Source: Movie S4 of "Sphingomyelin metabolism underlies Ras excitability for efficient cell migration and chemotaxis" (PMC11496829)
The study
The authors use starved Dictyostelium discoideum cells to ask whether sphingomyelin metabolism matters for the self-organised activation of the small GTPase Ras at the cell membrane, and for motility and chemotaxis. Fendiline is an inhibitor of acid sphingomyelinase, the enzyme that degrades sphingomyelin. In mammalian cells, abnormal sphingomyelin metabolism is known to deplete phosphatidylserine (PS) from cell membranes.

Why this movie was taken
It compares two additions to fendiline-cultivated cells (48 h culture and 3 h starvation with the drug). Panel A (left): BSA only, the carrier control. Panel B (right): PS dissolved with BSA. Green is RBD-Raf1-GFP, which binds active Ras (Ras-GTP); membrane signal reports where Ras is active. Confocal imaging; the methods describe latrunculin A (blocks actin polymerisation) and caffeine in the medium. Printed clock is min:sec, 00:00 to 09:50 over 60 frames, so about 10 s apart; the exact delay after addition is not stated. Scale bar 10 µm.

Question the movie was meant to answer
How does the distribution of active Ras behave over time in fendiline-treated cells given BSA alone or PS with BSA?

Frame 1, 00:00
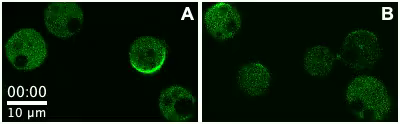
These Dictyostelium cells carry RBD-Raf1-GFP, a probe that sits in the cytosol until it binds Ras-GTP at the plasma membrane. Exchange factors load Ras with GTP and GAPs switch it off. From other work, positive feedback plus delayed inhibition makes Ras an excitable system that forms travelling Ras-GTP waves without an external cue, actin, or even PI3K or PTEN, although PIP3 feeds back on it (PMC6432713). All the cells are rounded, as expected when latrunculin removes the actin cortex, so any patch is probably membrane signalling rather than a protrusion. Caffeine suppresses the cells' own cAMP relay and also raises excitability, so that most untreated cells carry waves (PMC10933043).

Fendiline blocks sphingomyelin breakdown and may thereby deplete PS, an anionic inner-leaflet lipid that could help hold Ras or its regulators at the membrane. The test is whether adding PS changes Ras patterning beyond the BSA carrier.

At the start, one BSA cell already has a polarised Ras domain: a sharp crescent covering roughly a third or more of its outline, with the rest of its membrane quiet. Its neighbours keep the probe largely cytosolic, excluded from dark, probably vacuolar compartments. With PS, three of five cells show smaller or fainter domains: the upper-left cell along its top, the small cell in a short patch, and the dim, larger cell of a linked pair along its upper edge. Thus fendiline has not abolished patch formation in every cell, and one frame cannot show a PS effect.

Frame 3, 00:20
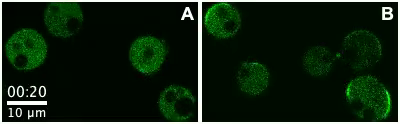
Ras is switching off in the BSA cell while new Ras-GTP domains ignite in a PS cell, so the patches are transient pulses, as expected of an excitable system. The BSA crescent retreats from its flanks to a short arc within 10 s and is essentially gone by 20 s, while the cytosol brightens as RBD-Raf1 is released. GAP activity, or another delayed inhibitor, has probably overtaken the exchange factors, first at the edges where feedback is weakest. The domain could instead have slid out of the confocal plane, but the cytosolic refilling favours real inactivation.

With PS, the large cell, nearly quiet at 10 s, recruits the probe to two opposite stretches of membrane by 20 s. These may be separate ignitions or one curved domain cut twice by the optical section. The upper-left PS cell's domain extends from its top along the adjacent side, suggesting spread into neighbouring membrane. The larger linked cell's weak arc moves from its top toward its outer flank, and the small cell's patch fades before a faint one appears at its top. The other BSA cells stay quiet. More PS than BSA cells are active, but a few cells over 20 s do not establish a PS effect.

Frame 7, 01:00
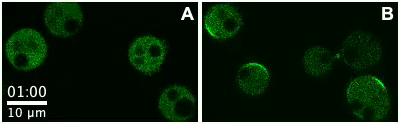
Ras-GTP domains are now travelling around the membrane of three PS cells, switching on ahead and off behind. In the upper-left PS cell the domain moves about a quarter turn in 40 s, from the top to the lower flank, while the vacuole stays put, so the signal moves rather than the cell. The small PS cell ignites strongly at its top, and its crescent broadens and shifts to the far shoulder.

In the large PS cell, both arcs advance toward the top until 50 s as the right arc fades behind. By 60 s the left arc has almost vanished along its whole length, leaving a short arc at the right one's leading end. Positive feedback probably recruits fresh membrane at the front while delayed inhibition, perhaps GAP-driven, quenches the rear. The larger linked PS cell's weak outer arc fades by about 50 s, so its first pulse ends without spreading further.

The BSA cells stay largely cytosolic, including the one that just pulsed, which may be refractory or below threshold. The contrast now leans toward more activity with PS: four of five cells have shown domains, and only the smaller linked cell has stayed quiet.

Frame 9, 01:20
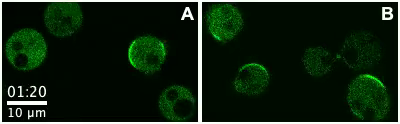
The BSA cell that pulsed at the start fires again, so fendiline without added PS still permits repeated Ras activation, after a quiet gap of only about 50 s. RBD-Raf1 gathers on two opposite flanks of this cell by 01:10; both arcs strengthen by 01:20, the left one more and spreading upward. Recruitment in about 10 s suggests positive feedback crossing a threshold. The paired arcs could be separate ignitions or one curved domain cut twice. Its vacuoles also shift, but the outline barely changes, so shape change is an unlikely cause.

In the large PS cell, the short arc left at 01:00 was a living front: it regrows across the top into a long arc, while the left flank stays off, perhaps refractory. The upper-left PS cell's domain continues around to the bottom and shortens. The small PS cell keeps its crescent, now reaching back over the top, and bulges on the opposite, quiet side.

The remaining BSA cells and the linked PS pair stay quiet, so the apparent lean toward PS weakens.

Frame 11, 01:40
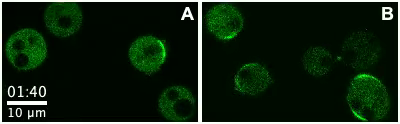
Two Ras-GTP domains in the active BSA cell now resolve into one. Both arcs persist at 01:30, but by 01:40 the left has vanished and the right has brightened into a sharp crescent. They may compete for a limiting component, such as free probe-accessible Ras regulators or shared substrate lipids, so that one wins. Equally, a single domain may have swept across membrane outside the optical section. Either way, fendiline plus BSA permits strong polarisation.

In the large PS cell, the upper front creeps leftward while the lower-left flank, beside its vacuoles, fires by 01:30 and sharpens by 01:40. This stretch lies below the left-flank domain that ended around 01:00 and had not visibly fired before, whereas the membrane that did fire there stays off. The new ignition therefore fits fresh membrane with a refractory neighbour. The upper-left PS cell's domain dims, then brightens farther along the bottom. The small PS cell's crescent spreads down its previously quiet, bulging side and weakens; the bulge came first, so Ras-GTP did not obviously drive it.

The other BSA cells and the linked PS pair remain quiet.

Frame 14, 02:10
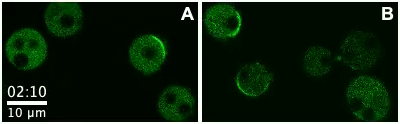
The large PS cell has shut down nearly all its visible Ras activity, one domain after the other. Its long upper front disappears within 10 s, by 01:50, while the lower-left arc holds, then fades to a faint remnant by 02:00. The upper front had lasted longer than the lower one, yet they end almost together, so a shared, cell-wide inhibitor or depleted substrate may be at work. The lower domain could also have moved beyond the cropped edge, or either out of the section.

Two other PS cells keep travelling waves. The upper-left cell's domain climbs from the bottom onto the flank beside its vacuole, lengthening as it goes. The small cell's crescent leaves the top and passes down the left flank to the bottom.

The BSA crescent also moves, reaching toward the top as its lower end retreats by 02:10. Fendiline plus BSA thus permits propagation as well as ignition. The other BSA cells and the linked PS pair remain quiet.

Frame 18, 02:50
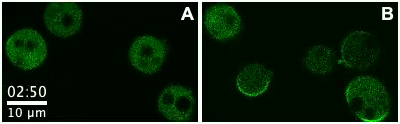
Ras switches off in the active BSA cell while new domains ignite in two PS cells. The BSA crescent's lower end keeps retreating, leaving a short arc near the top at 02:20, and by 02:30 the membrane is quiet. This visible pulse lasted about 70 s, and the trailing-edge loss fits delayed inhibition catching up with a stalled front, although the domain could have left the section. The far-left BSA cell may be gaining a faint patch at its upper left.

In the large PS cell, Ras re-ignites at the bottom by 02:30, only about 30 s after near-complete shutdown, then spreads into a long arc and onto the left flank by 02:50. Any cell-wide inhibition was therefore brief. The upper-left PS cell's long-lived wave shrinks and is gone by 02:50, while the small cell's crescent continues around the bottom toward the right.

The larger linked cell fires a second time: from 02:20 RBD-Raf1 lines much of the side facing its partner, sharply for so dim a cell and opposite the flank where its first pulse ended. All but one PS cell have now shown activity, renewing the lean toward PS, though cell numbers are small.

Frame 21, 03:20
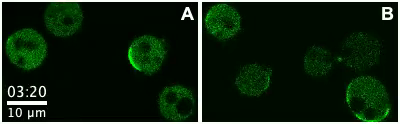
The same BSA cell fires a third time, strongly, while Ras activity in the PS cells recedes. Its membrane is quiet at 03:00, gathers RBD-Raf1 faintly along the left and lower-left flank by 03:10, and carries a sharp crescent there by 03:20. The crescent strengthens in place more than it spreads, suggesting that positive feedback amplified a broad stretch that had already crossed threshold. The far-left BSA cell holds a faint patch at its upper left that does not grow, perhaps a subthreshold response.

In the large PS cell, the left flank intensifies and coexists with the bottom domain through 03:10; both then weaken, the bottom one surviving mainly at its right end. Two strong domains in one cell weaken my suggestion of strict competition, unless they join outside the section.

The small PS cell's wave climbs the right flank as its rear switches off, leaving a dim arc. The larger linked cell loses its edge signal while its interior stays as bright as before, so this is probably real inactivation rather than loss of focus. The upper-left PS cell may be regaining a faint edge.

Strong activation thus does not require added PS.

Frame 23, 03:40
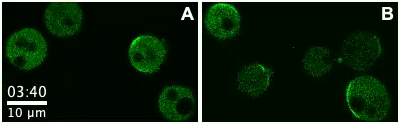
Ras-GTP in the active BSA cell spreads outward from its crescent and then switches off in the middle, which is how an excitable medium splits one pulse into two fronts. Having strengthened mostly in place until 03:20, the crescent lengthens at both ends by 03:30. By 03:40 its centre, the oldest active stretch, has lost RBD-Raf1, leaving a bright arc at the upper left and a faint one at the bottom. Delayed inhibition, probably GAP-driven, has likely caught up first where Ras had been active longest.

In the large PS cell, the bottom domain dies from its right end while the left-flank domain grows into a long arc. The small PS cell's wave dims at 03:30, then sharpens at the top right, apparently at the base of a dim bulge. The larger linked cell recruits RBD-Raf1 opposite its partner, another new site for this cell, and the upper-left cell brightens along its top, probably a weak re-ignition. PS cells are again more often active, but the BSA cell shows the same dynamics.

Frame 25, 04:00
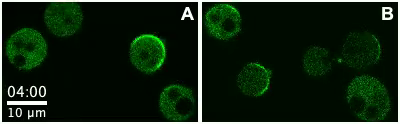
Ras in the active BSA cell now behaves as expected after a split pulse: two fronts run around opposite sides and meet on the far flank. The upper arc sweeps across the top to the right side by 03:50 while the faint bottom arc advances to the lower right. By 04:00 they form one strong crescent, leaving the original left flank quiet, probably refractory. The upper front covers about a quarter turn in 10 s, so membrane ahead may already have been near threshold, with neighbouring regions igniting almost together. Fendiline plus BSA thus permits fast, extensive propagation. The lower-right BSA cell may be gaining faint edge signal.

In the large PS cell, the left-flank domain collapses, nearly gone by 04:00, again after a brief pulse. The small PS cell's Ras domain instead lengthens from its top to its lower right, flanking the bulge. The larger linked cell's outer arc strengthens and persists, confirming real activation, and the upper-left cell keeps a weak top domain. Several PS cells stay active, but amplitude and spread are greatest in the BSA cell.

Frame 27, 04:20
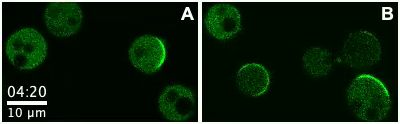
The large PS cell launches a new, strong Ras pulse on its top and right side, away from the left flank that shut down by 04:00. RBD-Raf1 gathers faintly along this whole stretch by 04:10 and sharpens into a crescent by 04:20, so a broad region probably crossed threshold almost together and was then amplified by positive feedback. The upper membrane has had about two and a half minutes to recover since its last visible domain, while the left flank is probably still refractory.

In the active BSA cell, the merged crescent retreats from the top, where the upper front passed, leaving a bright arc on the right. This fits colliding fronts with no excitable membrane left to invade, though the arc has not yet died.

The small PS cell's domain spreads to its upper left as its bulge disappears, so Ras activity does not depend on that bulge. The larger linked cell's outer arc fades to a trace at its top. The lower-right BSA cell's faint edge signal is clearest at 04:10 beside its vacuole and gone by 04:20, at most a weak response that failed to amplify.

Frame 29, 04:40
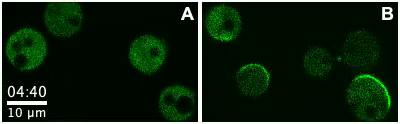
Ras switches off in the active BSA cell, ending a pulse of roughly 80 s, much like the earlier BSA pulse of about 70 s. Its right-hand crescent dims along its whole length within 10 s, leaving a trace by 04:30 and nothing by 04:40, while the cytosol brightens as RBD-Raf1 is released. This supports the idea that the two fronts met and annihilated, since the joined membrane had fired at about the same time and could be overtaken by delayed inhibition together. A vacuole comes into view, so some shift in the section is possible, but the cytosolic refilling favours real inactivation. All visible BSA cells are now quiet.

In the large PS cell, the crescent instead persists and its lower end advances down the right flank, presumably into recovered membrane. The small PS cell's domain retreats from its lower right but stays on its top and upper right. The upper-left PS cell gathers RBD-Raf1 at its bottom, probably a new, weak ignition, while the linked pair is quiet.

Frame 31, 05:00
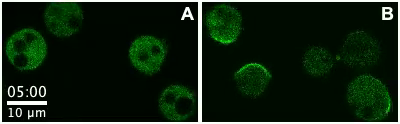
Ras in the large PS cell is switching off from the top down: delayed inhibition sweeps the older part of the domain while its lower front survives. The top thins by 04:50 as the lower end creeps farther down the right flank. By 05:00 only a short, weaker arc remains there. The top was active for roughly 50 s, and the front's slow advance probably let inhibition close in behind it.

In the small PS cell, the Ras domain instead expands to both shoulders, forming a cap with angular corners at its ends. Ras-GTP and shape now coincide, unlike the earlier bulge; residual cortex or altered membrane tension could explain this, but causality is unclear. The upper-left PS cell's bottom patch grows into a sustained crescent, confirming re-ignition.

The visible BSA cells and the linked PS pair remain quiet, so activity currently favours PS, though strong BSA pulses have occurred.

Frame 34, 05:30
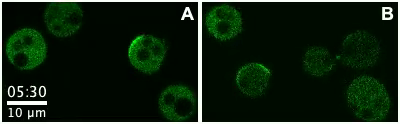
Ras reignites in the central BSA cell while two PS cells fall quiet and a third splits its domain. The central BSA cell is quiet through 05:10, gathers RBD-Raf1 faintly along its upper-left edge by 05:20 and carries a clear crescent there by 05:30. This gradual start again fits positive feedback amplifying a stretch that has crossed threshold, without added PS.

In the large PS cell, the last right-flank arc disappears by 05:10, so delayed inhibition has probably overtaken its front. The upper-left PS cell's bottom crescent shrinks to a spot by 05:10 and is gone by 05:20; loss from the edges suggests inactivation, but a vacuole appears alongside, so a shift in the section may contribute.

The small PS cell's cap weakens in its middle, at the top, while its left end advances onto the left flank. By 05:30 a strong arc at the upper right and a weaker one on the left are separating, as when inhibition catches the oldest stretch of a spreading pulse. Its left corner rounds off as the front passes on down the flank, while the right corner stays beside the strong arc, so signal and shape are only loosely linked.

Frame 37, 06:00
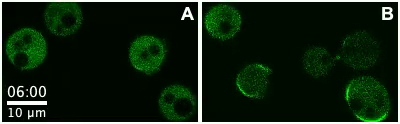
Ras in the active BSA cell runs as a short travelling wave, while two PS cells each hold two Ras-GTP domains. The BSA crescent moves from the upper left down the left flank, switching off behind itself, and by 06:00 only a trace remains at the lower left as the cytosol brightens. The pulse began some 40-50 s after its predecessor ended and is weaker, so incomplete recovery may be helping inhibition catch the front, which could also be leaving the section.

In the large PS cell, RBD-Raf1 gathers faintly at the bottom by 05:40 and forms a strong crescent by 05:50; a separate left-flank domain appears within the next 10 s. Both regions had about two minutes to recover, and they also fired together around 03:00, so they may be favoured sites.

The small PS cell's cap completes its split: the top is quiet by 05:40, the left front moves down toward the bottom and strengthens, and the top-right arc stays put and weakens. Its pointed corner persists at that arc, while the left front runs along smooth membrane and a blunt second corner appears just ahead of it near 06:00. Active Ras and corners therefore do not simply coincide. The larger linked cell may gain a faint edge signal.

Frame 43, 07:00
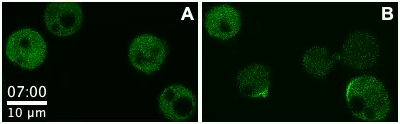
Ras in the small PS cell runs as one travelling wave while other PS cells fire brief pulses. The small cell's left-side domain advances along the bottom to the lower right, switching off behind itself, and by 07:00 is compressed into a bright patch at a pointed corner. That corner stood out from about 06:10, ahead of the wave, so here shape preceded strong Ras-GTP. The old top-right arc is gone by 06:20 while its corner is still prominent, and the corner then softens slowly. Shape outlasts signal there, so Ras-GTP does not directly hold the corners.

In the large PS cell, the left and bottom domains approach each other and form a nearly continuous arc by 06:20, then fade almost completely by 06:40. The left flank refires strongly by 07:00, so local inhibition can lift within about 30 s. The upper-left PS cell carries a lower-left crescent around 06:30 that is gone by 06:50. Around 06:40 both linked cells respond briefly, the larger weakly on the side facing its partner and the smaller, until now quiet, at its far side. Every PS cell has now shown some Ras activity.

The active BSA cell's wave reappears under the cell before dying by 06:30, so that pulse lasted about 60 s. BSA cells are then quiet.

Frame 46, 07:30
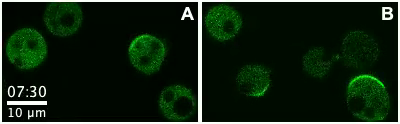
A travelling Ras wave sweeps the large PS cell, while the central BSA cell ignites again without added PS. In the PS cell, the left-flank domain advances over the top to the right shoulder in 30 s, roughly 0.3 µm/s. By 07:30 RBD-Raf1 is strong up to the leading end and lost from the lower left. The front outruns its switching-off rear, so the arc lengthens; positive feedback probably finds the top well recovered.

The BSA cell gathers RBD-Raf1 at its upper left by 07:10, strengthens it down the left flank by 07:20, then carries a longer but weaker arc over the top at 07:30. Its recent pulses began near 03:10, 05:20 and 07:10, suggesting a recovery cycle of about two minutes.

The small PS cell's corner rounds off while its lower-right arc persists, which weakens the signal-shape link. Other cells remain largely quiet in both conditions.

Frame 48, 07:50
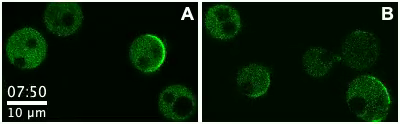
Ras activity in the central BSA cell now sweeps around the membrane as a fast wave and grows into its broadest domain of this pulse. The leading end runs from the top to the right flank by 07:40 and to the bottom by 07:50, about a quarter turn per 10 s (roughly 0.7 µm/s). The upper left switches off within the first 10 s, but the rear then pauses at the top, so the crescent lengthens to nearly half the outline. Such speed again suggests membrane ahead close to threshold, igniting almost together. Fendiline plus BSA clearly supports vigorous propagation.

In the large PS cell, the wave pauses at the right shoulder, then moves down the flank as its top-left rear switches off and the whole arc weakens. RBD-Raf1 also gathers at the bottom by 07:40 and strengthens, again at the suspected favoured site.

The small PS cell's arc spreads thinly up its right side while dimming. The larger linked PS cell gains a weak arc along its top, another low-amplitude response. Other cells stay quiet.

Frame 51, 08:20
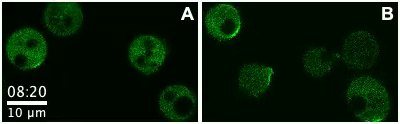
Ras switches off in the central BSA cell while its far-left BSA neighbour recruits the probe, more clearly than in its faint patch near 03:00. The central crescent retreats from both ends, faster at the top, to a short right-flank arc by 08:10. It is gone by 08:20 as the cytosol evens out, after roughly 60-70 s, close to this cell's earlier pulses. Loss from both ends suggests that the front stalled and inhibition closed in on it. The far-left cell gathers RBD-Raf1 weakly at its lower right from about 08:00, so excitability without PS is probably not confined to one cell.

In the large PS cell, the right-flank wave shrinks to a spot and dies by 08:10, while the bottom domain persists, weaker. The upper-left PS cell ignites beside its vacuole and carries a clear crescent by 08:20.

The small PS cell's wave climbs its right flank. A corner appears at the upper right by 08:00, before strong Ras-GTP arrives there, so signal does not simply precede shape.

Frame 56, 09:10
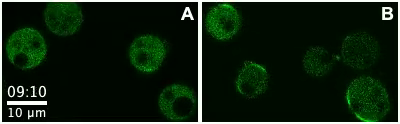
Ras in the large PS cell re-ignites on its left flank, again at a suspected favoured site, after its bottom domain dies by 08:30. RBD-Raf1 gathers faintly there at 08:50, sharpens by 09:00 and extends to the bottom by 09:10. The bottom therefore becomes active again after only about 40 s, so local inhibition can lift quickly.

The small PS cell's wave spreads from the right flank over the top. By 09:10 the right flank has switched off and a second arc lies on the left, either the advancing front or a separate ignition. The corner becomes a dim nub outside the active arc and disappears while Ras-GTP persists, again arguing against a simple signal-shape link.

The upper-left PS cell's crescent lengthens around its vacuole, then fades by 09:00 as its top begins to recruit probe.

The far-left BSA cell's weak arc dies by about 09:00 without amplifying, probably a subthreshold response. The central BSA cell may be brightening along its bottom edge at 09:10, near its two-minute recovery time. Activity currently favours PS.

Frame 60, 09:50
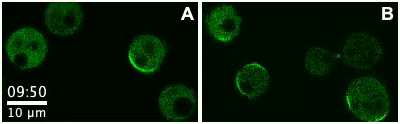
The central BSA cell fires again on its roughly two-minute cycle, so the brightening at 09:10 was a real ignition. Its Ras domain sharpens at the bottom by 09:20 and spreads both ways by 09:30. The left end then climbs the flank while the lower-right end switches off by 09:50, turning a symmetric spread into a one-way wave. Recent pulses began at different membrane sites, so the timing probably reflects cell-wide recovery rather than a fixed pacemaker patch.

In the large PS cell, the left-to-bottom domain weakens and loses its middle by 09:50, leaving two arcs, like the BSA split at 03:40. The small PS cell's top and left arcs strengthen and nearly join. The upper-left PS cell's top signal fades before a bottom crescent appears.

The other BSA cells and the linked pair stay quiet. Overall, more PS cells show recurrent Ras activity, while strong recent BSA pulses come from one cell. That suggests PS support for excitability, but few cells and no pre-addition baseline leave it unproven.

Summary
Ras at the Dictyostelium membrane behaves as an excitable system. Positive feedback probably ignites a Ras-GTP domain, and delayed inhibition, perhaps by GAPs, then quenches it. RBD-Raf1-GFP reports this by moving from cytosol to membrane and back. The rounded cells fit loss of the actin cortex, so the domains do not need protrusions.

With BSA, one cell carries a crescent at 00:00 that is gone by 00:20. The same cell fires again from about 01:10, 03:10, 05:20, 07:10 and 09:10. The four complete pulses last roughly 60–80 s, with quiet gaps of about 40–50 s. Its waves travel, split (03:40) and merge (04:00). Its three neighbours never fire strongly; the far-left cell shows a faint patch (03:00) and a weak arc (08:00–08:50).

With PS, four of five cells are repeatedly active. The small cell carries travelling domains almost continuously from about 00:30. The large cell fires repeatedly, often at its left flank and bottom, and the upper-left cell fires intermittently. The larger linked cell gives dim, recurrent arcs (00:00, 02:30, 04:00, 06:40, 07:50), and its partner responds once, briefly (06:40).

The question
The movie answers partly. It shows clearly how active Ras behaves: transient, travelling domains occur in both conditions (BSA at 02:10, 04:20 and 09:50; PS at 02:10, 04:20, 07:00 and 09:50). With BSA, most cells keep the probe cytosolic, and strong activity is confined to one. With PS, most cells are active and two are rarely silent for long, which suggests that PS partly restores excitability. In another movie of the study, fendiline cells without sphingomyelinase or drug wash-out look much like the BSA panel, with one of four fully visible cells firing repeatedly over the first 10 min. A review of this work reports that added PS recovers the travelling waves (PMC10933043); about 84% of wild-type cells carry them under latrunculin and caffeine (PMC6432713).

This movie alone does not prove a PS effect. One of four cells against four of five is a small sample, the BSA cell's pulses are as strong and broad as any with PS, and there is no pre-addition baseline or drug-free control in it. PS uptake is not shown either.

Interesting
1. *A two-minute cycle.* The active BSA cell ignites every 110–130 s from different membrane sites. Cell-wide recovery may set the timing; caffeine is known to turn single excitations into oscillations (PMC10933043). The rhythm is clear but from one cell; its cause is a guess. Test it with longer recordings of many cells, with whole-membrane imaging and altered Ras GAP activity.

2. *Rapid, local refiring with PS.* The large PS cell refires its left flank or bottom within 30–50 s and sustains two domains at once (03:00, 06:00, 09:50). PS may shorten recovery, or these sites may be favoured. Confidence is low, since domains may join outside the section. Volumetric imaging with a PS probe such as Lact-C2, in PS and BSA cells, would test both.

3. *Splitting and collision.* In the BSA cell, one domain loses its centre (03:40); its fronts meet on the far side (04:00) and die together (04:40). The small PS cell's cap splits too (05:00–05:40), one front then travelling on. The BSA meeting resembles annihilation, with moderate confidence. Test it by triggering two fronts optogenetically and asking whether they always extinguish on meeting.

